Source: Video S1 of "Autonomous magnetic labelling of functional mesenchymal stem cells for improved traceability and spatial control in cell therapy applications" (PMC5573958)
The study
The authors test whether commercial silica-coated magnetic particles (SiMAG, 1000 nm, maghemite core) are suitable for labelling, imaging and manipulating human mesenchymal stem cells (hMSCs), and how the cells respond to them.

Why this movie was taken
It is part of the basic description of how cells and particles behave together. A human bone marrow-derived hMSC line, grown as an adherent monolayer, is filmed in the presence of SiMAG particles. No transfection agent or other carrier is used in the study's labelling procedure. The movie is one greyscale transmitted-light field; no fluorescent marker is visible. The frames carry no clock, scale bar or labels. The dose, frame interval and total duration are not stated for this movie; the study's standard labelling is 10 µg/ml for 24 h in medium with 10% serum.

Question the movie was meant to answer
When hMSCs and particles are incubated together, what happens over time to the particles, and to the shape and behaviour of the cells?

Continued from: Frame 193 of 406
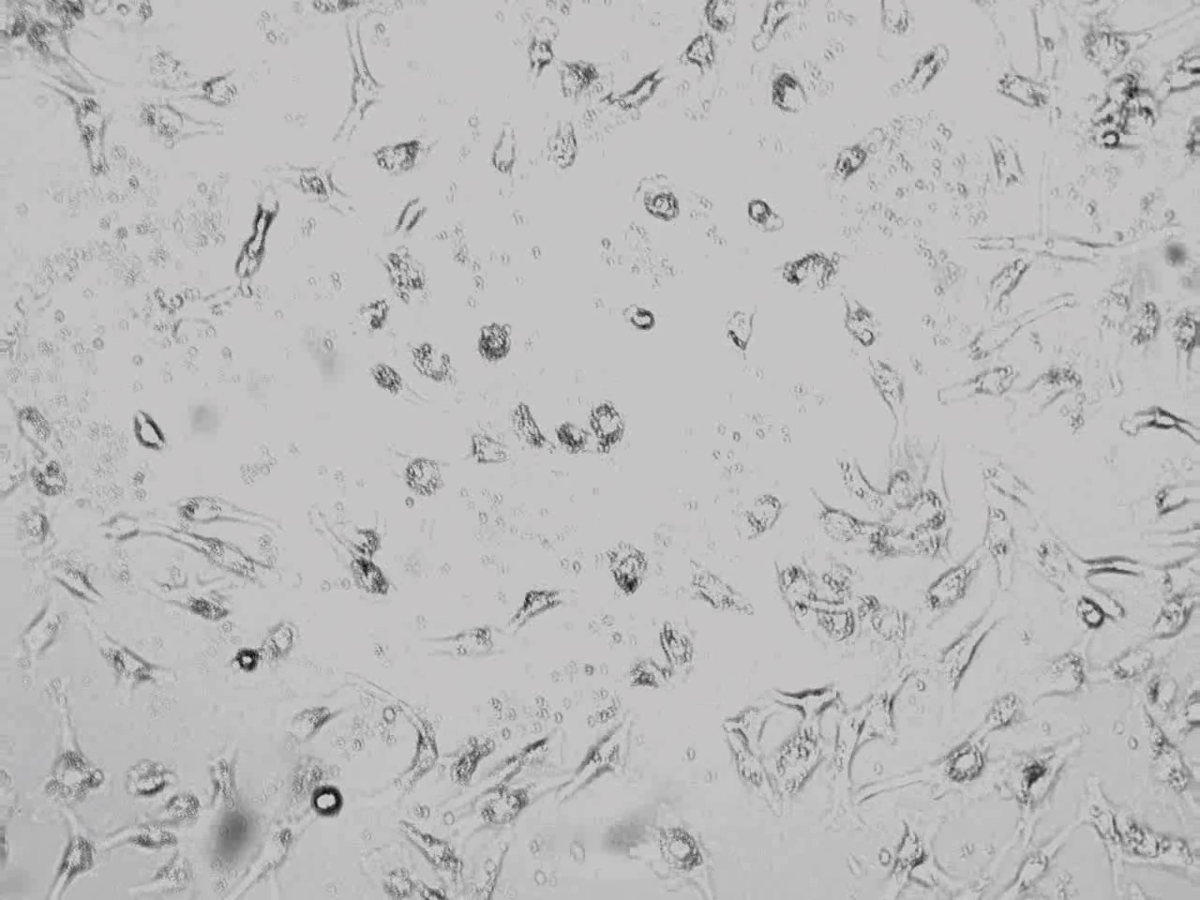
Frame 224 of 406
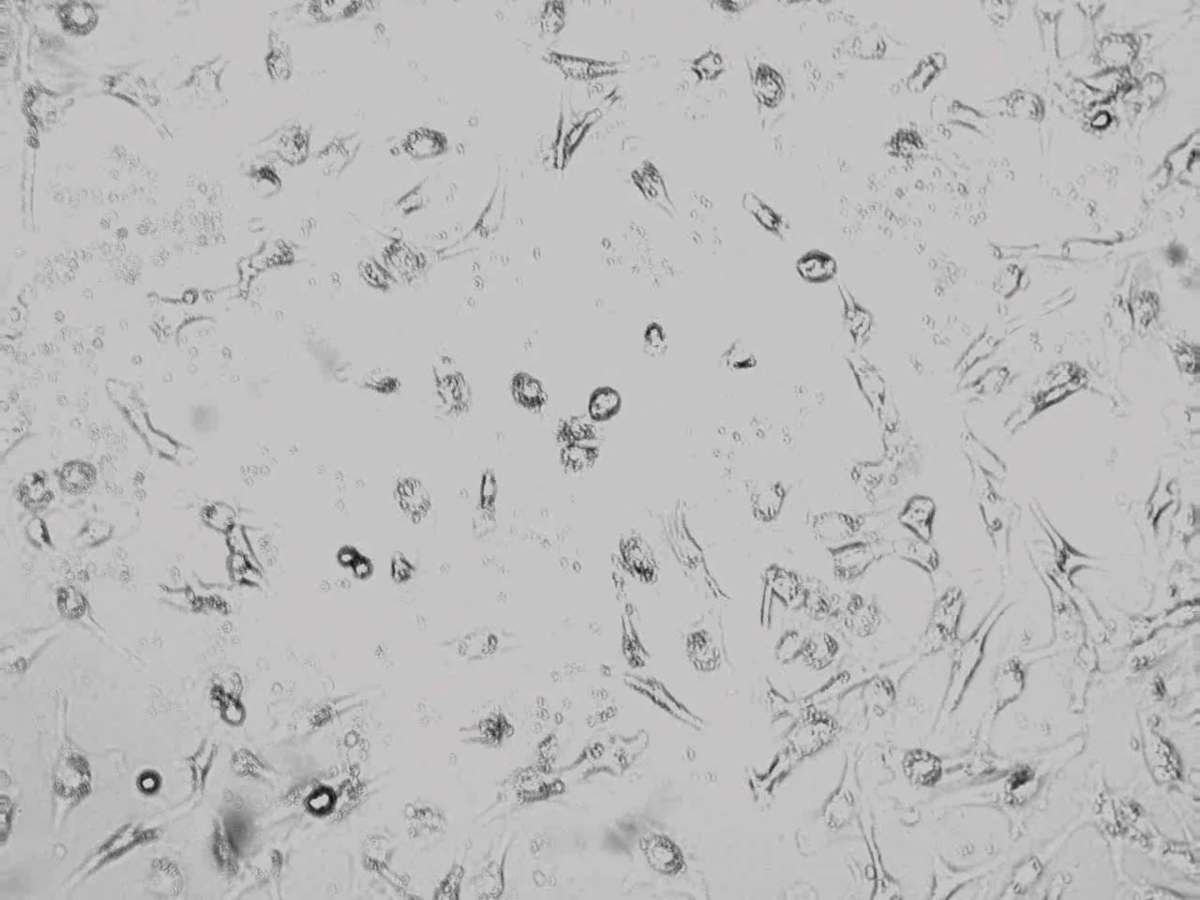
The stem cells carry their loads into further divisions, and adhesion is again dismantled more slowly than the cell is cut in two. The isolated left-hand spindle rounds, splits and re-elongates, confirming that its contraction was mitotic. The dark, granular cell left of centre gradually loses its long process, becomes a smooth sphere and only then pinches into a figure-eight, fitting cortical actomyosin tension followed by a fast contractile ring. A lower-central cell stays round for a while, then splits and flattens quickly.

Among the central granule-rich bodies, two take on smoother, bright outlines, as does the arched cell to their upper right. Mitotic entry is likely, but none has split. Two neighbouring bodies keep their bumpy surfaces.

At lower left, one persistent sphere becomes joined to a paler neighbour and shifts with it. Adhesion or engulfment of a damaged cell could explain this, so its fate stays open; the other remains round. Resting particle patches largely persist where few cells have crossed, still favouring contact-dependent collection.

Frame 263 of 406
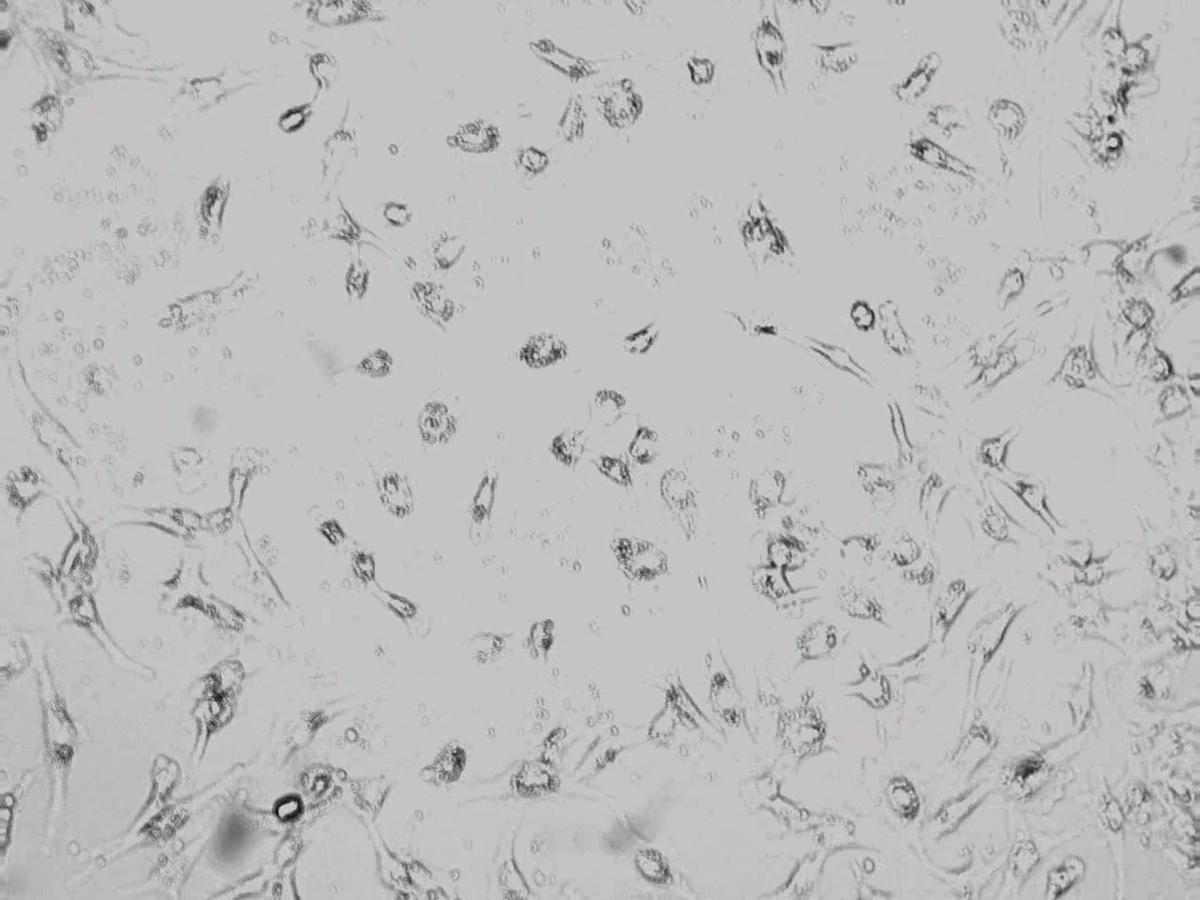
The stem cells convert rounding into fast division and respreading, and continue collecting particles mainly where they crawl. The arched cell right of centre splits at once, confirming mitosis; its daughters stretch into a chain. One of the smooth central cells does the same: it pinches into a figure-eight, and its daughters wedge in among the bumpy bodies, giving four small cells where there were three. In the crowded particle-rich group farther right, a cell rounds, pinches in two and flattens, so heavy loading still permits cytokinesis. The left-of-centre daughters lengthen, then separate along a line with their neighbour, probably by traction.

Not all rounding leads to division. The other smooth central cell becomes granular again without splitting, so its compact outline was a passing contraction.

At lower left, one long-lived sphere loses its round outline and becomes a granular, spread body among its neighbours. The other deforms but stays dense and attached to its neighbour.

The upper-left resting patch thins where granular cells now lie, while the uncrossed patch above centre persists, supporting contact-driven collection.

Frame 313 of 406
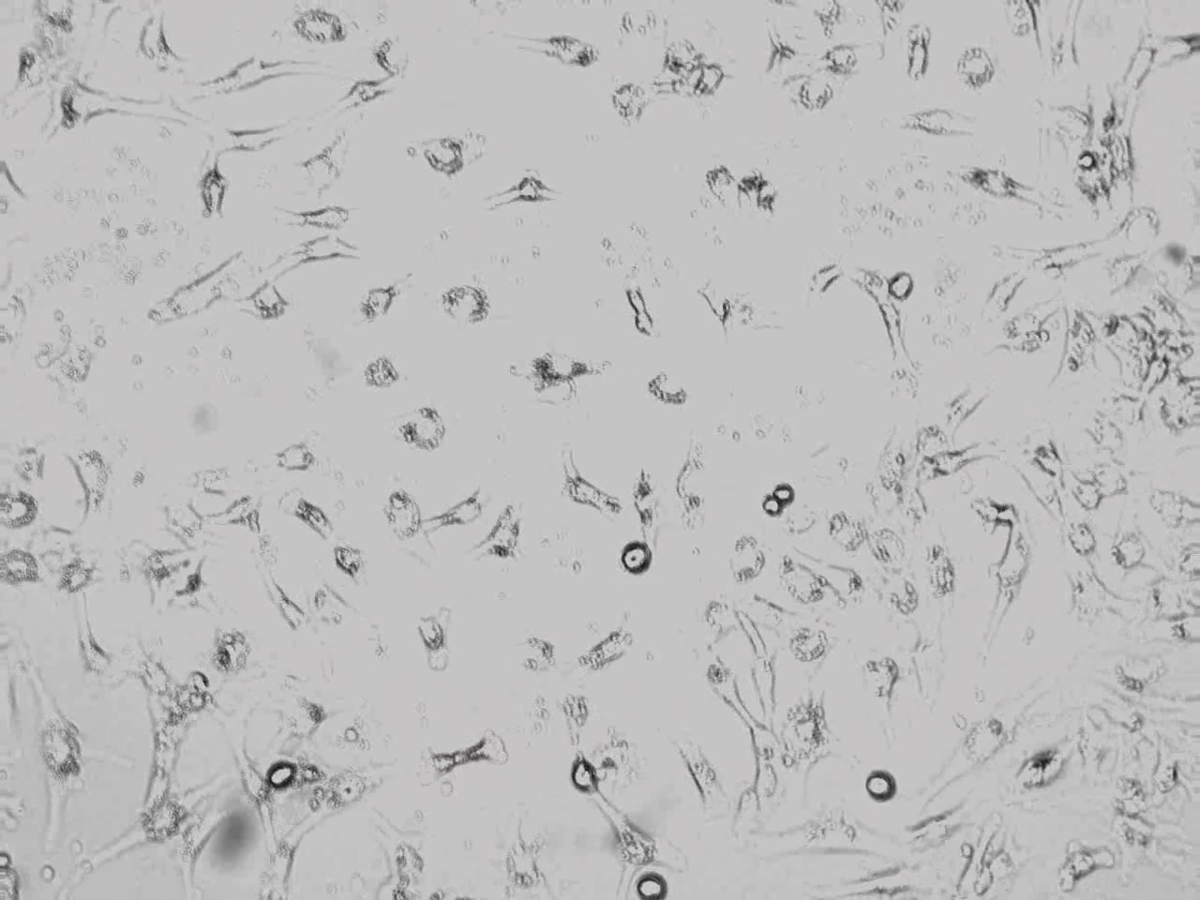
The loaded stem cells go through another burst of division, but a few stay round well beyond the usual time. A granular cell in the lower centre draws in its tail, becomes a dense sphere, pinches, and its daughters already spread pale fan-like ends in opposite directions, fitting actin-driven re-adhesion after cytokinesis. A top-centre spindle and a granular cell lower right of centre follow the same course, the latter giving long spindle daughters. Right of centre, a newly rounded cell has just split. Particle loads therefore still pass through mitosis, and the lower-centre cell goes from sphere to pair in about ten frames.

In contrast, a central granule-rich cell rounds early and remains an unsplit sphere, as does a cell at the bottom edge. Mitotic delay, poor re-adhesion or damage could explain this; a load effect is only a guess, since most loaded cells divide promptly. A lower-right sphere has only just rounded and may simply be entering mitosis. The dense lower-left sphere also persists.

Unrounded loaded cells keep crawling with granules around the cell body, while the resting patches at the upper left and upper right largely remain, so little new collection is evident there.

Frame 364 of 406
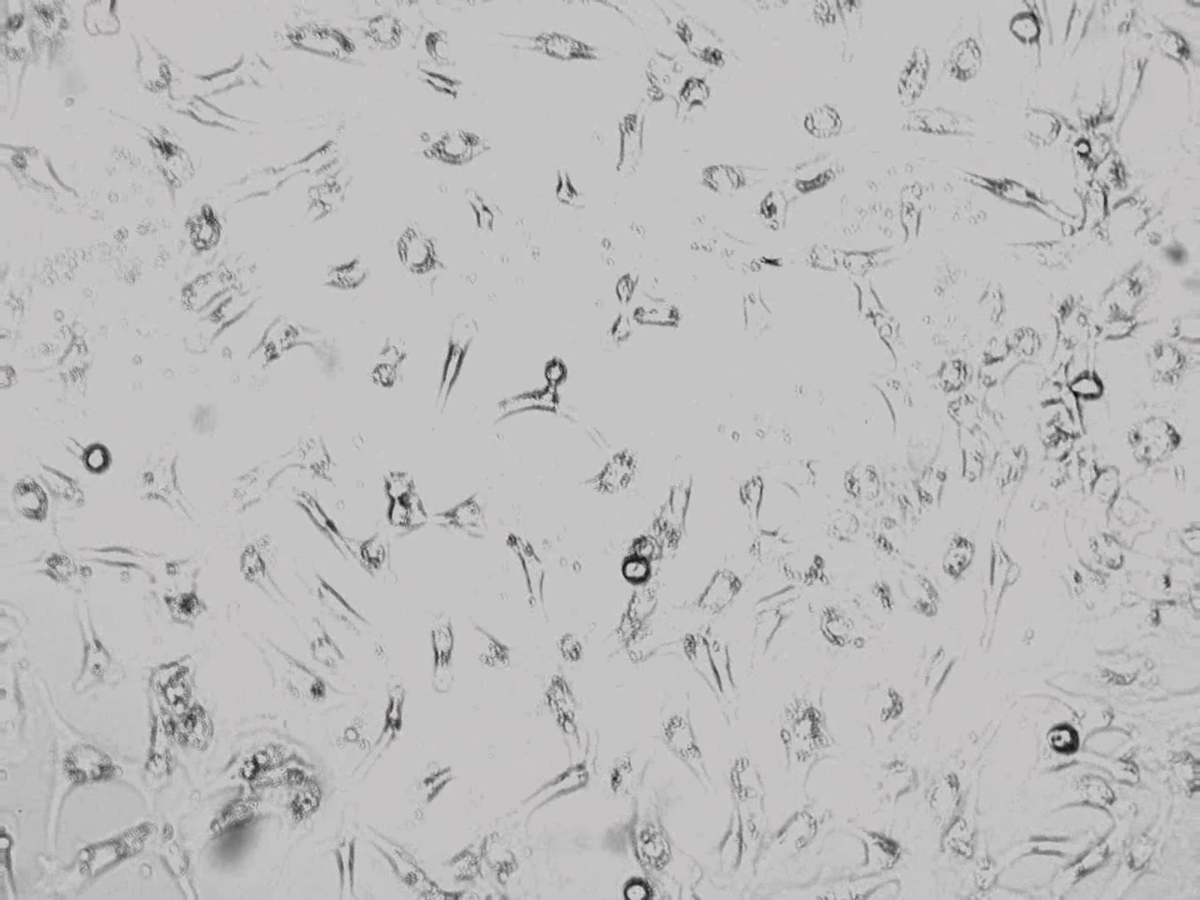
The loaded stem cells keep dividing, and one long-rounded cell loses its spherical form. At lower right, the newly rounded sphere pinches into a figure-eight within a few frames and flattens into granular daughters, so it was an ordinary mitosis. Left of centre, a granule-ringed cell tightens into a bright teardrop and pinches; one daughter becomes a long spindle and the other settles onto its neighbour, fitting a fast contractile ring followed by actin-driven re-adhesion. An upper-central cell rounds and soon gives two separated, angular daughters, and a cell beside the persistent central sphere splits as a figure-eight and lengthens into a chain.

The dense lower-left sphere becomes teardrop-shaped, then merges into a broad granular body; respreading, fusion or uptake by a neighbour are all possible.

The central and bottom-edge spheres remain unsplit, while new spheres at the left, right and top right may be entering mitosis. Near the centre, a granular cell of the dark clump draws up into a bright-edged body on curved neighbours and then narrows to a small sphere on a neck, either a furrow or a stretched attachment. The small resting patch above centre is nearly gone where cells have crossed, while particles persist at the upper left, so contact still limits collection.

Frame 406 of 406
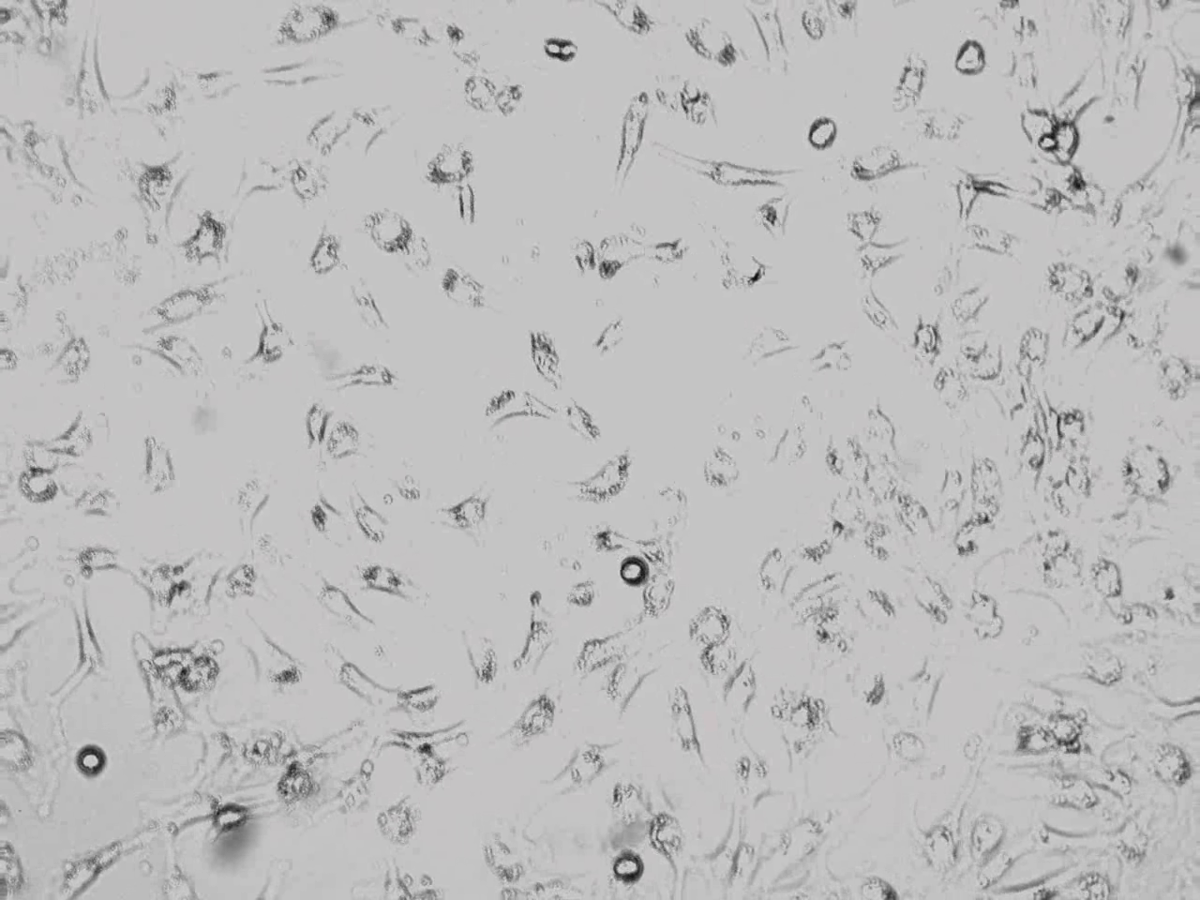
By the end, the stem cells have gathered most nearby particles into granular bodies and still crawl, round up and divide. The left-hand sphere stays round, then pinches and flattens quickly, confirming mitosis; the right-hand sphere splits almost at once. A spindle at upper right tightens into a sphere, then extends into a chain of two, while a top-centre sphere has just pinched into a figure-eight. At lower left, a flat cell shortens into a sphere, first held by thin tethers, fitting adhesion release under cortical tension; it has not split.

The small necked body on curved processes near the centre lengthens and becomes a granular, spread cell, and another granular body moves away from its base, so it was alive and may have divided. The central and bottom-edge spheres remain undivided, still suggesting arrest or damage of unknown cause.

Resting rings above centre look sparser where cells crossed, while some persist at upper left. Overall, this favours contact-driven capture, probably with engulfment, without general loss of motility or division. Internalisation, and any subtler slowing without an unlabelled control, remain unproven.

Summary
Human mesenchymal stem cells collect settled particles by crawling over them, then carry the load through movement and division. At frame 1, sparse, mostly spindle-shaped cells lie among evenly scattered particles, and crawling through frame 30 leaves that pattern intact. Coarse granules appear in cells by frame 54. The background brightens between frames 1 and 97 and hides faint particles, so frames of similar brightness must be compared. On that basis open ground has lost only about a tenth of its particles by frame 98, about a fifth by frame 137, and a further quarter between frames 97 and 193. By frame 193 granules form rosettes around cell bodies. By frame 406 the cells are more numerous, central ground is nearly bare, and remnants persist, notably at the upper left.

Divisions recur from frame 14 to the end, including in granule-rich cells from frame 127. Cells dismantle adhesions slowly, pinch in two quickly and respread, as expected for cortical tension followed by a contractile ring. A few cells stay round, and one at the upper left blebbed and broke down by frame 168. There is no clock, so timing is in frames only.

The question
The movie answers this partly. Scattered particles become depleted while cells become granular, and the loss follows contact. Between frames 98 and 127, about 20% of resting particles on ground that cells crossed were still in place, against about 75% of those more than roughly two rounded-cell diameters away (about 9% would match by chance). Later intervals show the same contrast. Cells still extend processes, retract, crawl and divide; frames 127, 150 and 313 include loaded cells. Many cells look more compact and granule-packed later, but spindles remain, and crowding could contribute.

It does not prove internalisation: transmitted light cannot separate engulfed from surface-bound particles. In other work SiMAG particles do enter hMSCs and lie in lysosomes beside the nucleus (PMC6350623). The rings look large for single 1 µm particles, so clumping or diffraction is likely. Without unlabelled cells or a clock, subtle effects on speed, shape or division cannot be judged; a high dose of much smaller silica-coated magnetic particles did shrink hMSCs and slow their migration (PMC6835988).

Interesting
Loaded cells divide, and daughters often remain granular (frames 127–150, 313). Internalised particles are probably shared out and diluted, perhaps unequally. I am confident about division, but not about sharing. Lineage tracking with iron measurement or a fluorescent SiMAG would test it.

Granules gather around pale centres in the cell body while the thin ends stay clear (frames 98, 193, 406). This could mean dynein-driven transport to perinuclear lysosomes; surface clustering by rearward actin flow is the alternative. The arrangement is fairly sure, the mechanism a guess. Confocal imaging with LAMP1 staining, electron microscopy, and dynein or actin inhibitors would separate them.

Several examined cells go from sphere to pair in about 6 to 25 frames, but a few stay round for more than a hundred: one at the upper left (about frames 12–148, then blebbing and rupture), one near the centre from about frame 267 and one at the bottom edge. Mitotic arrest, poor adhesion or dying cells could explain them. The persistence is clear, its cause unknown, and a link to particles unproven. Histone and viability reporters, compared across doses and unlabelled controls, would test it.

